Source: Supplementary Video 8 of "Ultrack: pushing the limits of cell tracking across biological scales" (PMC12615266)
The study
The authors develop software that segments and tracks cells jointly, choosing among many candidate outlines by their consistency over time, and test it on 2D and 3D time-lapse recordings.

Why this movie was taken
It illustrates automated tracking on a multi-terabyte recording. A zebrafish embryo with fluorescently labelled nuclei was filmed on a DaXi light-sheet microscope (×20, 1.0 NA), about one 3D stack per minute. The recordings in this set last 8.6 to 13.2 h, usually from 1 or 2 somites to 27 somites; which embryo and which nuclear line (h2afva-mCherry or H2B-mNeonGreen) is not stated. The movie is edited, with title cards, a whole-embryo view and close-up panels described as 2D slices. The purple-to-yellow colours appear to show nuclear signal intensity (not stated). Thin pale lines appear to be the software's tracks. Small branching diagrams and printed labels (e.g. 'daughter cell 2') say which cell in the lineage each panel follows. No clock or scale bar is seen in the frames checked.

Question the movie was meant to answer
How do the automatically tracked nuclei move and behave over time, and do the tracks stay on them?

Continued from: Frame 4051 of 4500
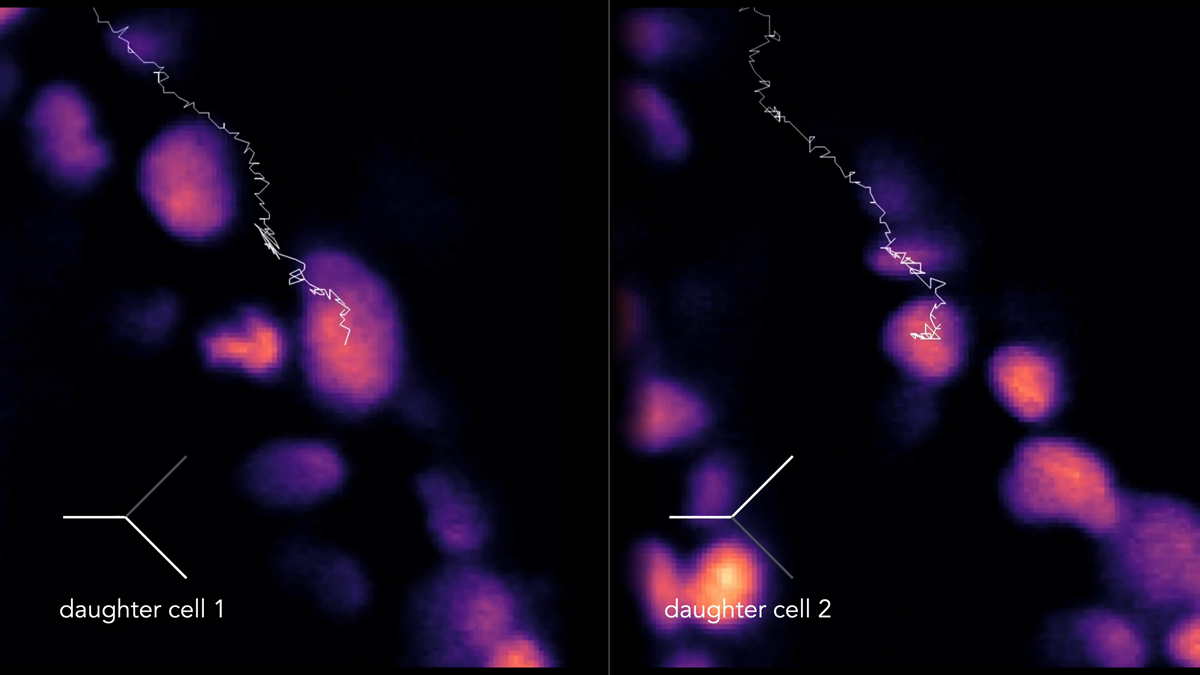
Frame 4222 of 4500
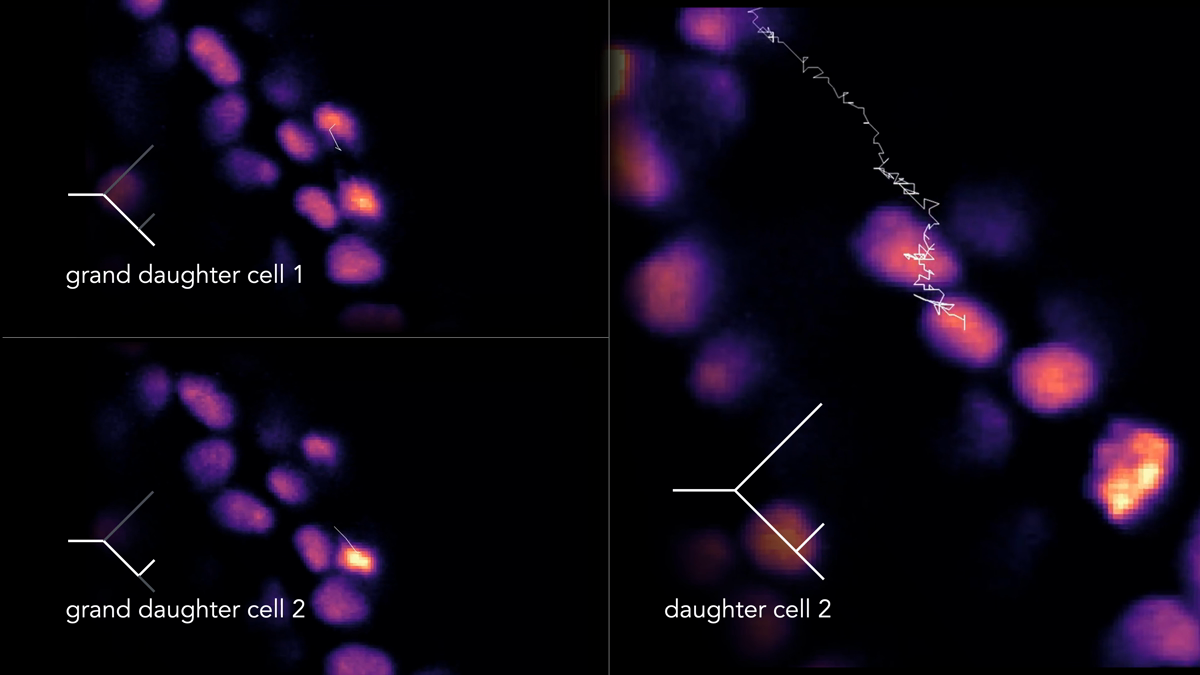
Daughter 1 enters mitosis and divides, while daughter 2 stays undivided. Daughter 1's large oval nucleus first becomes patchy, then contracts into a compact, irregular, intensely labelled mass, as expected when chromosomes condense. The earlier suspicion that her track had switched to an overlapping surface or yolk-layer nucleus now looks less likely: her enlargement fits nuclear growth before mitosis, though a merged neighbour could exaggerate it. The movie then holds still at the fork, so that pause is not mitotic arrest.

The two granddaughters are subsequently followed on separate, small, bright nuclei. Their short paths run in opposite directions, roughly along the local file, giving the clearest evidence yet of sister chromatin separating.

The lobed neighbour beside daughter 1 divides just before her. It opens into a patchy ring, then is replaced by two compact, intensely labelled bars well apart on either side of where the ring lay. One rounds up against daughter 1 and the other stays farther along the file, both dimming as re-forming nuclei should. Ahead of daughter 2, another nucleus develops bright, coarse clumps, probably condensing chromosomes, but has not visibly split. Nearby cells are therefore dividing at similar times, although daughter 2's smooth nucleus shows that sisters need not.

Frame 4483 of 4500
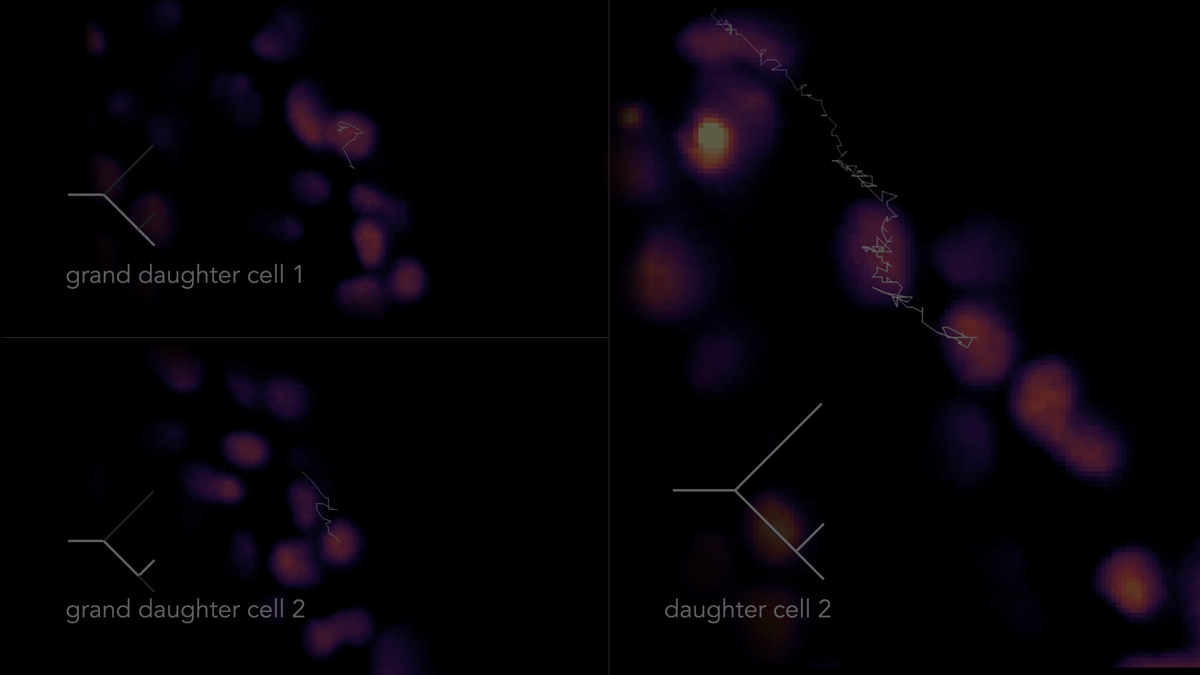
The granddaughters leave mitosis and rebuild interphase nuclei: each compact, intensely labelled chromatin mass becomes a rounder, smoother and dimmer nucleus, as expected when chromosomes decondense. Their slices, which at first shared many neighbours, come to show different sets, so the sisters probably separate partly in depth. Their short paths bend more than they advance, suggesting local jostling or nuclear re-rounding more than long-range migration.

The clumped nucleus ahead of daughter 2 completes mitosis in view. Its clumps align into a single, very bright bar, as in a metaphase plate seen edge-on, which next appears as a broad, clumped disc, as if tilted. Two bright, roughly parallel bars then replace it, well apart, and become rounder and dimmer. These are separated sister chromatids re-forming nuclei. Daughter 2 only broadens slightly and never divides.

Farther back along her path, an extremely bright spot intensifies against a broader, dimmer nucleus. It could be dying, condensed chromatin or an overlapping mitotic cell. The movie then holds and fades, so the final dimming is not histone loss.

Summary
The zebrafish embryo builds its axis around the yolk while its cells move and divide. Histone-labelled nuclei stay visible through mitosis. Times are frame numbers, because the edited movie shows no clock.

From 73 to 541 the smooth band of nuclei thickens and both ends swell. By 1126 transverse furrows, probably somite boundaries, cross the trunk and the tailbud projects. By 1702 the tail curls toward the head and a notch narrows the yolk beside it, probably beginning the yolk extension. 

The tracked cell moves from over the yolk to the trunk's inner margin and divides at about 617–633. Its daughters are carried tailward, largely with the trunk. One divides later: its diagram forks by 1865, but its paths part only at about 1977–2017. Unrelated flank cells are seen splitting too (793–811, 1121–1144).

The close-ups replay this lineage from 2089. The mother's chromatin forms a bar across her row before the fork (2601–2625), and both daughters start as compact, bright masses (2753–2761). Daughter 1 enlarges, condenses and divides between 4051 and 4222, and the granddaughters rebuild smooth nuclei by 4289. Daughter 2 never visibly divides.

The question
The movie answers this partly. The tracked nuclei move mainly along with the surrounding tissue: up to 541 about two-thirds of the mother's sideways path is shared with the trunk. Sisters separate only modestly (1126, 1702). In close-up, each path usually ends on one nucleus despite touching neighbours (3655), and condensation precedes both forks, so the divisions do not rest on tracking alone. 

Weak points are the first split, where two chromatin masses are never seen together with certainty, and 3871–4051, where daughter 1's path turns jagged beside overlapping nuclei. Her later condensation makes a track switch less likely without excluding it. One lineage, in 2D slices, cannot establish accuracy across the whole embryo.

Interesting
Sister cycles diverge: daughter 1 divides while daughter 2 keeps a smooth nucleus to the end. Nearby, a neighbour of daughter 1 (4081–4089) and a nucleus ahead of daughter 2 (4233–4249) also divide. Daughter 1's cycle fills about two-thirds of the whole-embryo sequence, roughly 6–9 h if that sequence evenly covers a recording of 8.6–13.2 h. Local cues or chance could set the timing. I am fairly confident of the asynchrony but not its cause. Measuring many sister pairs with a FUCCI cell-cycle reporter would test this.

Large, dim, well-spaced nuclei over the yolk (1126–1702) are probably polyploid yolk syncytial nuclei, with surface epithelium the alternative. They pass in and out of the mother's neighbourhood on her yolk side (2089–2665), suggesting that layers slide past each other. My confidence is moderate. A syncytium-specific label, DNA-content measurement and 3D tracking of both layers would help.

The tracked cells lie in single files that border nuclei-free space on the outer side, and the mother's path follows the embryo's outer slope (2121–2601). The files are therefore probably a thin surface sheet cut edge-on. The early zebrafish epidermis has two layers, an outer periderm from the enveloping layer and an inner basal layer from ectoderm [PMC6975926], so epidermis is now a stronger candidate than lateral or intermediate mesoderm. This is still a guess. Photoconverting these cells and later checking epithelial, vascular and kidney markers would identify them.

